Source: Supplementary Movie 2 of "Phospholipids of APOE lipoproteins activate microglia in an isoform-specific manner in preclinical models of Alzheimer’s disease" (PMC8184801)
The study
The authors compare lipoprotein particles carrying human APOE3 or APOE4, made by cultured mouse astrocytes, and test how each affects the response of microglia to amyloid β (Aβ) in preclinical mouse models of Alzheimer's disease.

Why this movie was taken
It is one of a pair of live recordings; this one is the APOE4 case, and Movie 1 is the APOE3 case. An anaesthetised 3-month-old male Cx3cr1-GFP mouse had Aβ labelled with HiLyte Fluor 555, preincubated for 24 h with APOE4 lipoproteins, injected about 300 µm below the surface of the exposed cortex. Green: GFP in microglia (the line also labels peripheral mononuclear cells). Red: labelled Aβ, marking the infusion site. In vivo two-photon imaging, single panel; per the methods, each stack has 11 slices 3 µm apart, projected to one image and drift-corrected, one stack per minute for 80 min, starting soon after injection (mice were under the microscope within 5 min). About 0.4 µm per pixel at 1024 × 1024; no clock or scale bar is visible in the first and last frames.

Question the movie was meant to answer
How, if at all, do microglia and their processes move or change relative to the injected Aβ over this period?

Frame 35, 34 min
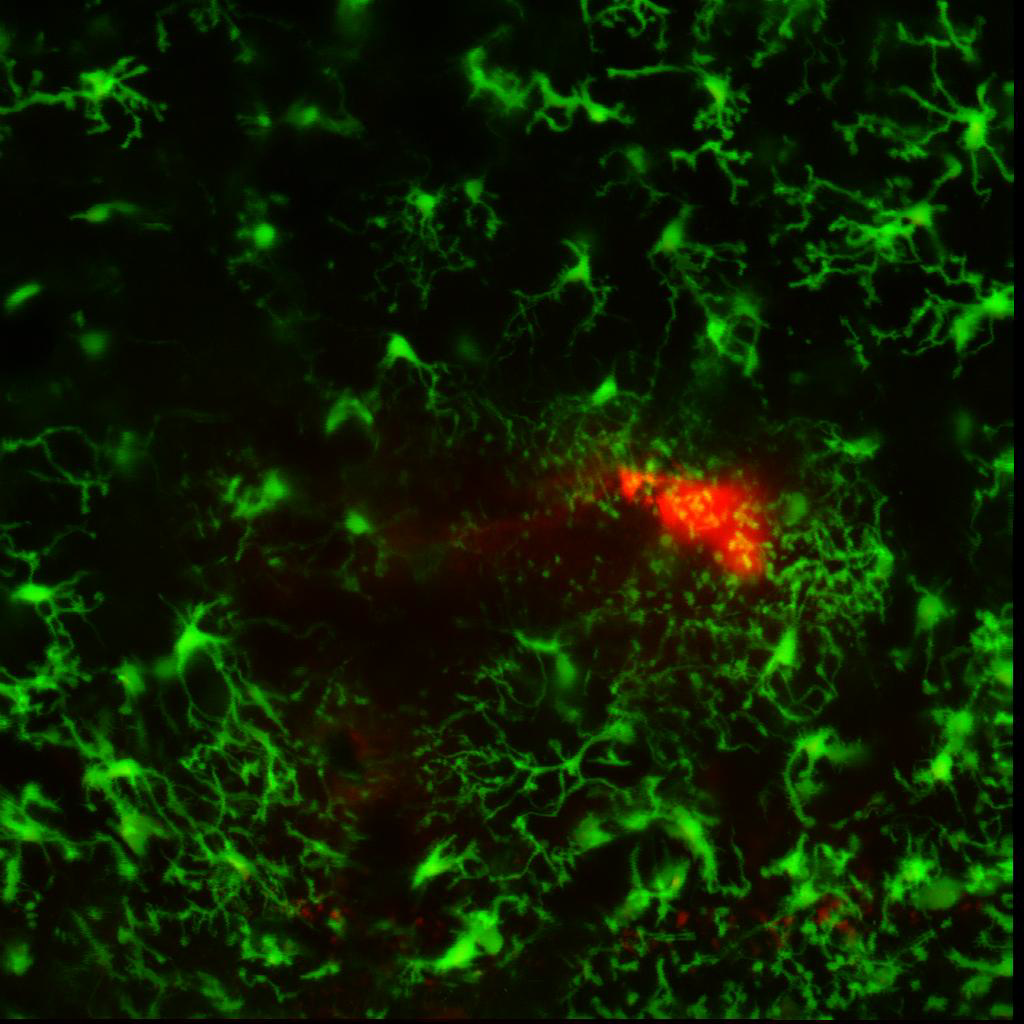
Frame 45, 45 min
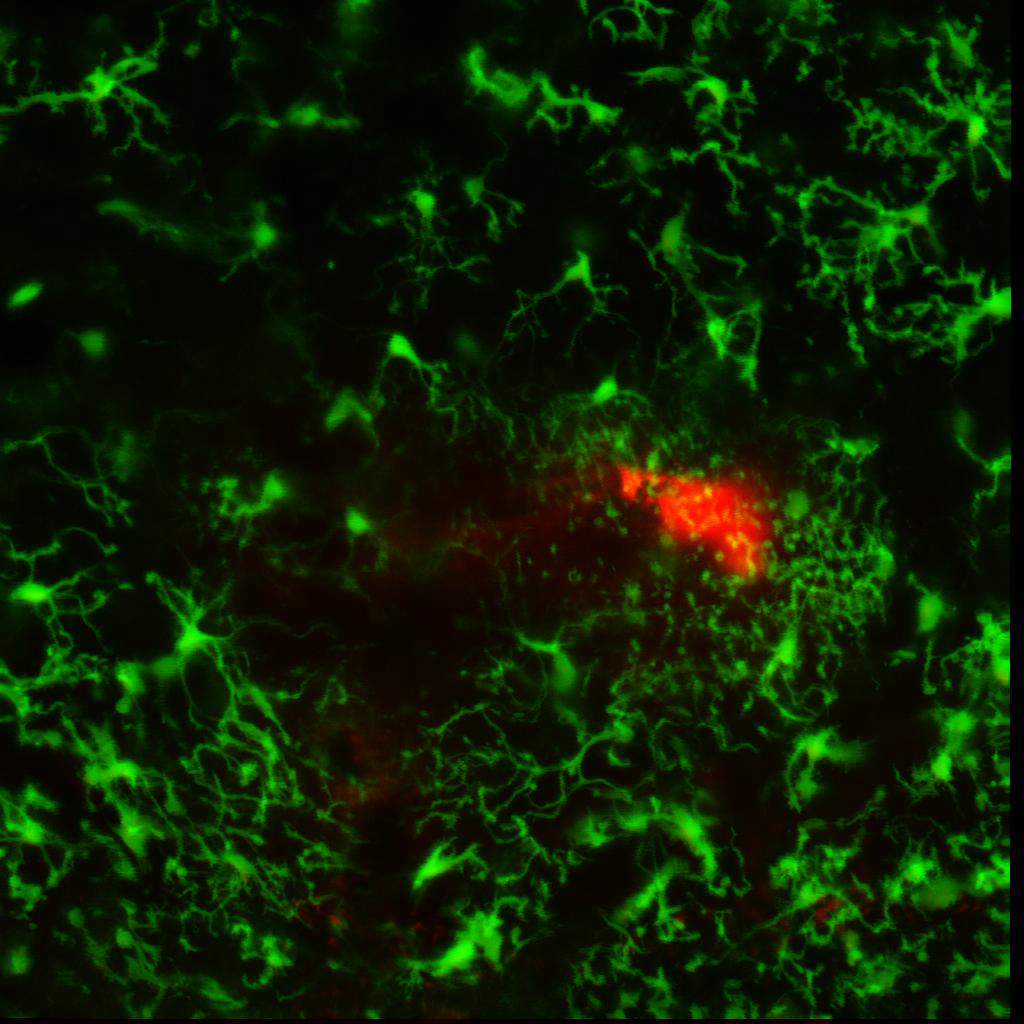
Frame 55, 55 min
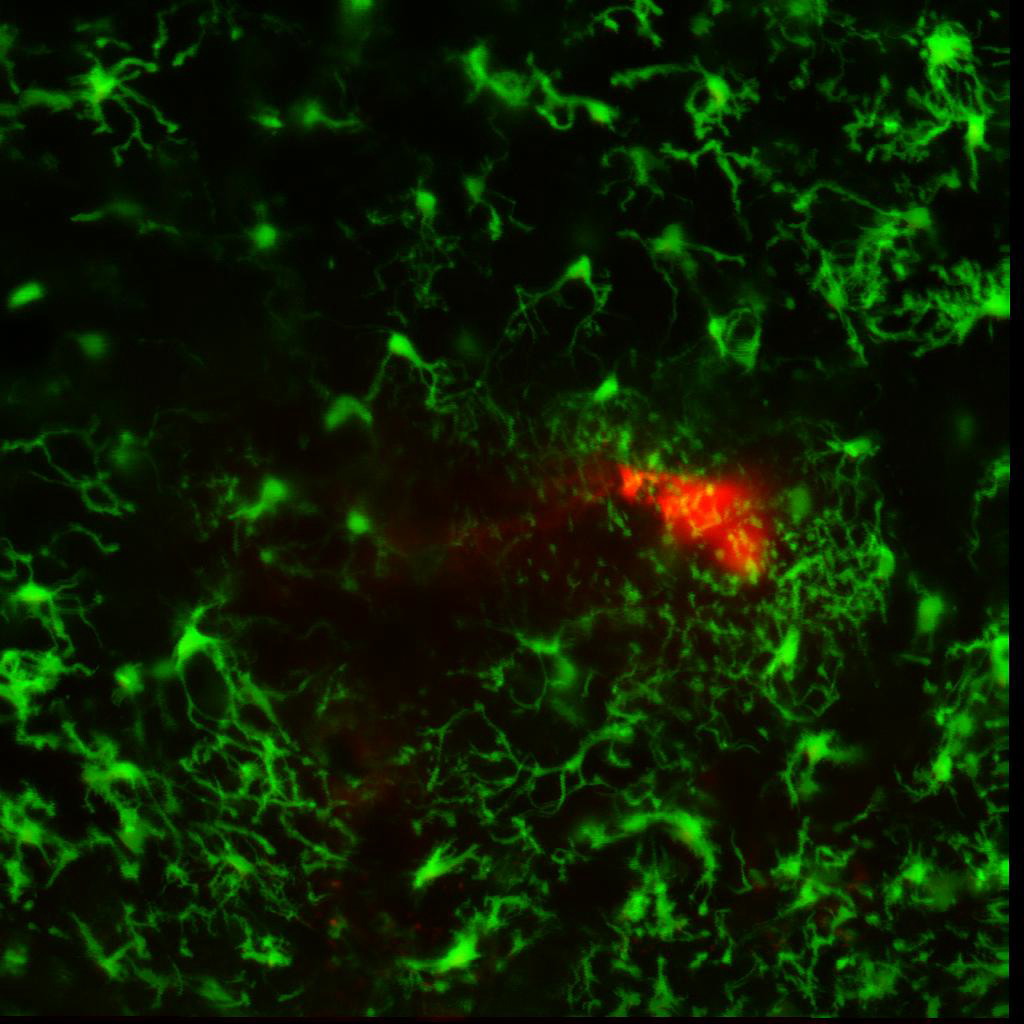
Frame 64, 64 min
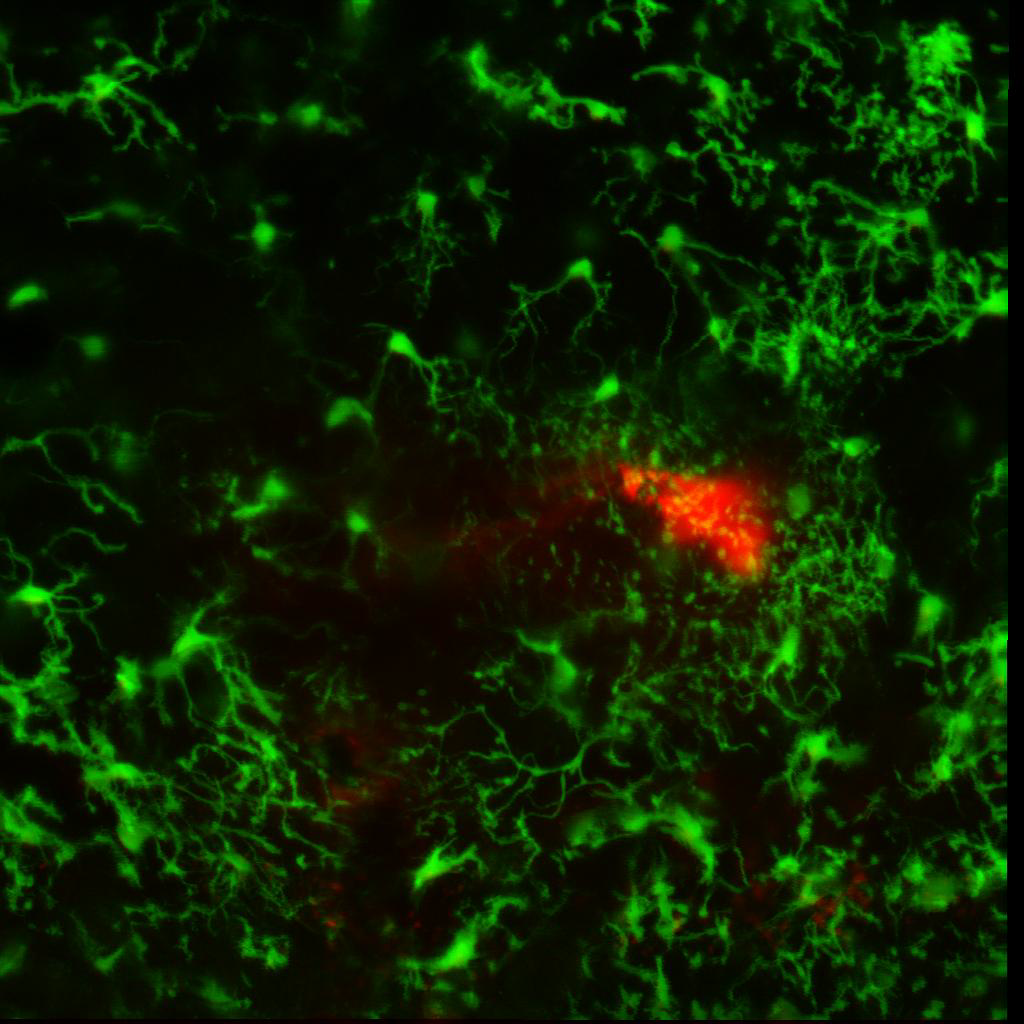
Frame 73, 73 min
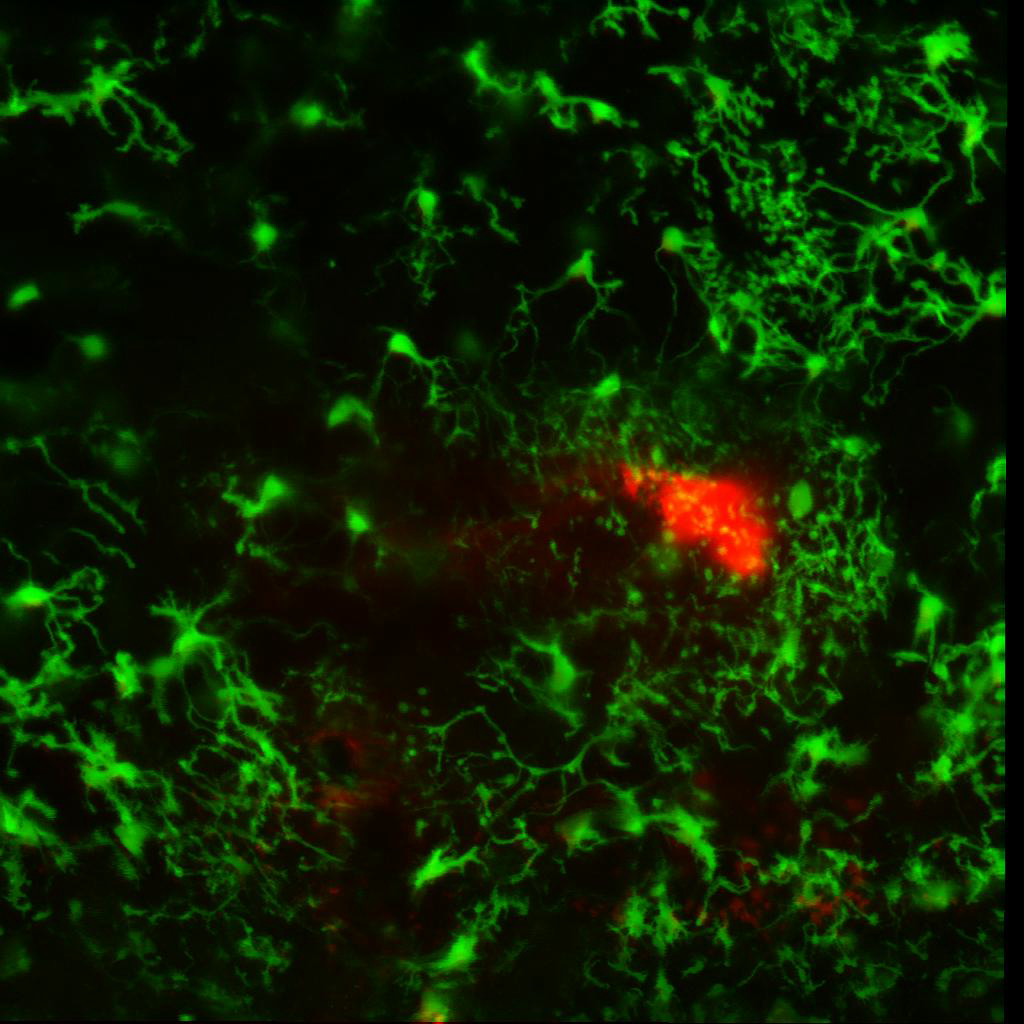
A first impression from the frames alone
Aβ-channel signal appears in or at the edge of somata far from the deposit. Seen: small spots or tints in the Aβ channel lie at the body or lower edge of these somata. They are faint at about 34-46 min in two cells and clearer in several by about 70-77 min, but were not evident at the start. The notes describe dual signal only in the body at the field edge. Inference: soluble labelled Aβ may have spread and accumulated in perinuclear endosomes of cells that never reach the deposit, so uptake could be missed if only the deposit is scored. Lysosomal autofluorescence, light-induced autofluorescence, bleed-through, channel offset or depth change could look the same. These are the same cells that later converge, so imaging stress is also plausible.

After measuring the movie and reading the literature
Late red spots are a channel-alignment error
Red spots that seem to appear late on microglia far from the injected amyloid were already there in the first minutes in all 12 cell bodies measured, hidden under the green signal, and show at the edges later because the two colours slide apart by about 10 pixels (about 4 µm).

The first reader saw red, the amyloid colour, appear late at the edges of microglial cell bodies far from the injected deposit, and asked whether soluble amyloid had spread and been swallowed by cells that never touched it. The spots are visible. Their late arrival is not supported as biology.

First, what could not be tested: there are no raw stacks, no dye-free injection and no lysosomal staining, so I cannot say what the red in these cells is. I can say when it was there. In frames 1-5 all 12 upper cell bodies measured already carry red, entirely under the green, where it shows only as a faint yellow tint. Their mean red is flat for 80 minutes; 3 gain, 5 lose and 4 do not change. Brighter green cells are redder throughout.

What changes is the alignment of the colours. In 12 of 12 cell bodies, and in six of six regions around the deposit, red slides from about zero to 4-7 pixels left and 6-11 down, about 3-5 µm. Undoing the slide clears the red fringe in 11 of 12; the twelfth has almost no red by then. Shifting the first frames creates red outside the green in 11 of 12. The APOE3 movie has at most 2 pixels of offset and no late fringe, though its display may be scaled differently. I infer that drift correction treated the channels separately, but the blank margins support this only for the vertical part at frames 70 and 80.

Some measurements speak against me. Two named cells redden beyond their own early trend. The convergence cell was nearly as red at frames 2-3, dimmed, recovered, dimmed at frame 67 and recovered again, and the cell on the tubular outline follows it while four others change in the opposite sense, as slow focus drift would give. Only the tube cell ends clearly redder than it began, and it is also greener. Red haze rises late below and right of the deposit, but not on the upper side where these cells lie.

The constant red is probably bleed-through plus lysosomal autofluorescence: cell bodies are redder than equally green processes, and microglia of this age are known to carry such material (PMC10624656). Uptake before recording remains possible.

The paper reports in vivo uptake by flow cytometry at 4 and 24 hours; no figure viewed plots amyloid in distant cell bodies during imaging. Late colour overlap in this movie file is off by about 4 µm; whether the published analysis shares this is unknown.

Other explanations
1. Soluble Aβ accumulating in distant somata during the movie. FOR: 2 of 12 cells rise above their own early trend, 3 of 12 gain more than 5 units, and red haze rises late on the lower/right side. AGAINST: 12-soma mean flat, 5 of 12 lose, upper-side haze not rising, swings up and down shared between cells. About 4-5%.
2. Aβ already taken up before frame 1. FOR: at equal green (140-200) soma red exceeds non-soma red (16.8-28.7 versus 9.9-14.5; one early non-soma bin has only 10 pixels). AGAINST: no mean change over 80 min. Not testable here; about 20% as a contributor.
3. Lysosomal autofluorescence as contributor to the constant red. FOR: soma excess; reported in P60-P90 mouse cortex. AGAINST: not tested. About 60%.
4. Light-induced autofluorescence growing with imaging. FOR: the same 2 cells. AGAINST: 5 of 12 decline, mean flat. About 3%.
5. Pure GFP bleed-through. FOR: red follows green. AGAINST: soma excess at equal green. A likely contributor, not the whole.

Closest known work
Nearest opened: PMC10624656 (passages): lipofuscin-like autofluorescence in microglial lysosomes of P60-P90 mouse cortex, seen in green and red, can be mistaken for engulfed material. Same: cell type, age, colours, pitfall. Differs: fixed tissue, confocal, no Aβ.
PMC8184801 (source, opened): uptake of Aβ-555 by flow at 4 and 24 h. Differs: no per-soma imaging.
Not opened, abstracts only: PMC10067636 (autofluorescence in microglial lysosomes from 3 months), PMC6886781 (bleed-through in multiphoton images gives false positives), PMC3543396 (motion artefacts in two-photon imaging).
Left as new: no biology; only that this movie file has a growing red/green offset.

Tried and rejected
- Red read at the green peak: ratio seemed to fall 0.118 to 0.045 because red had slid off the green; replaced.
- Late red predicted from each cell's early red/green line: residuals +12.7 (tube), +20.0 (convergence), also -15.7, -13.6 and others near zero; kept as evidence against, not taken as uptake, because the line is fitted mostly to dim frames.
- Separate drift correction as the shown cause: only partly matched by margins, so withdrawn to inference.
- 'No spreading haze': narrowed to the upper side after a check.
- Pure bleed-through: rejected as the whole explanation.
- Movie 1 as a quantitative bleed-through control: not used, display scaling unknown.

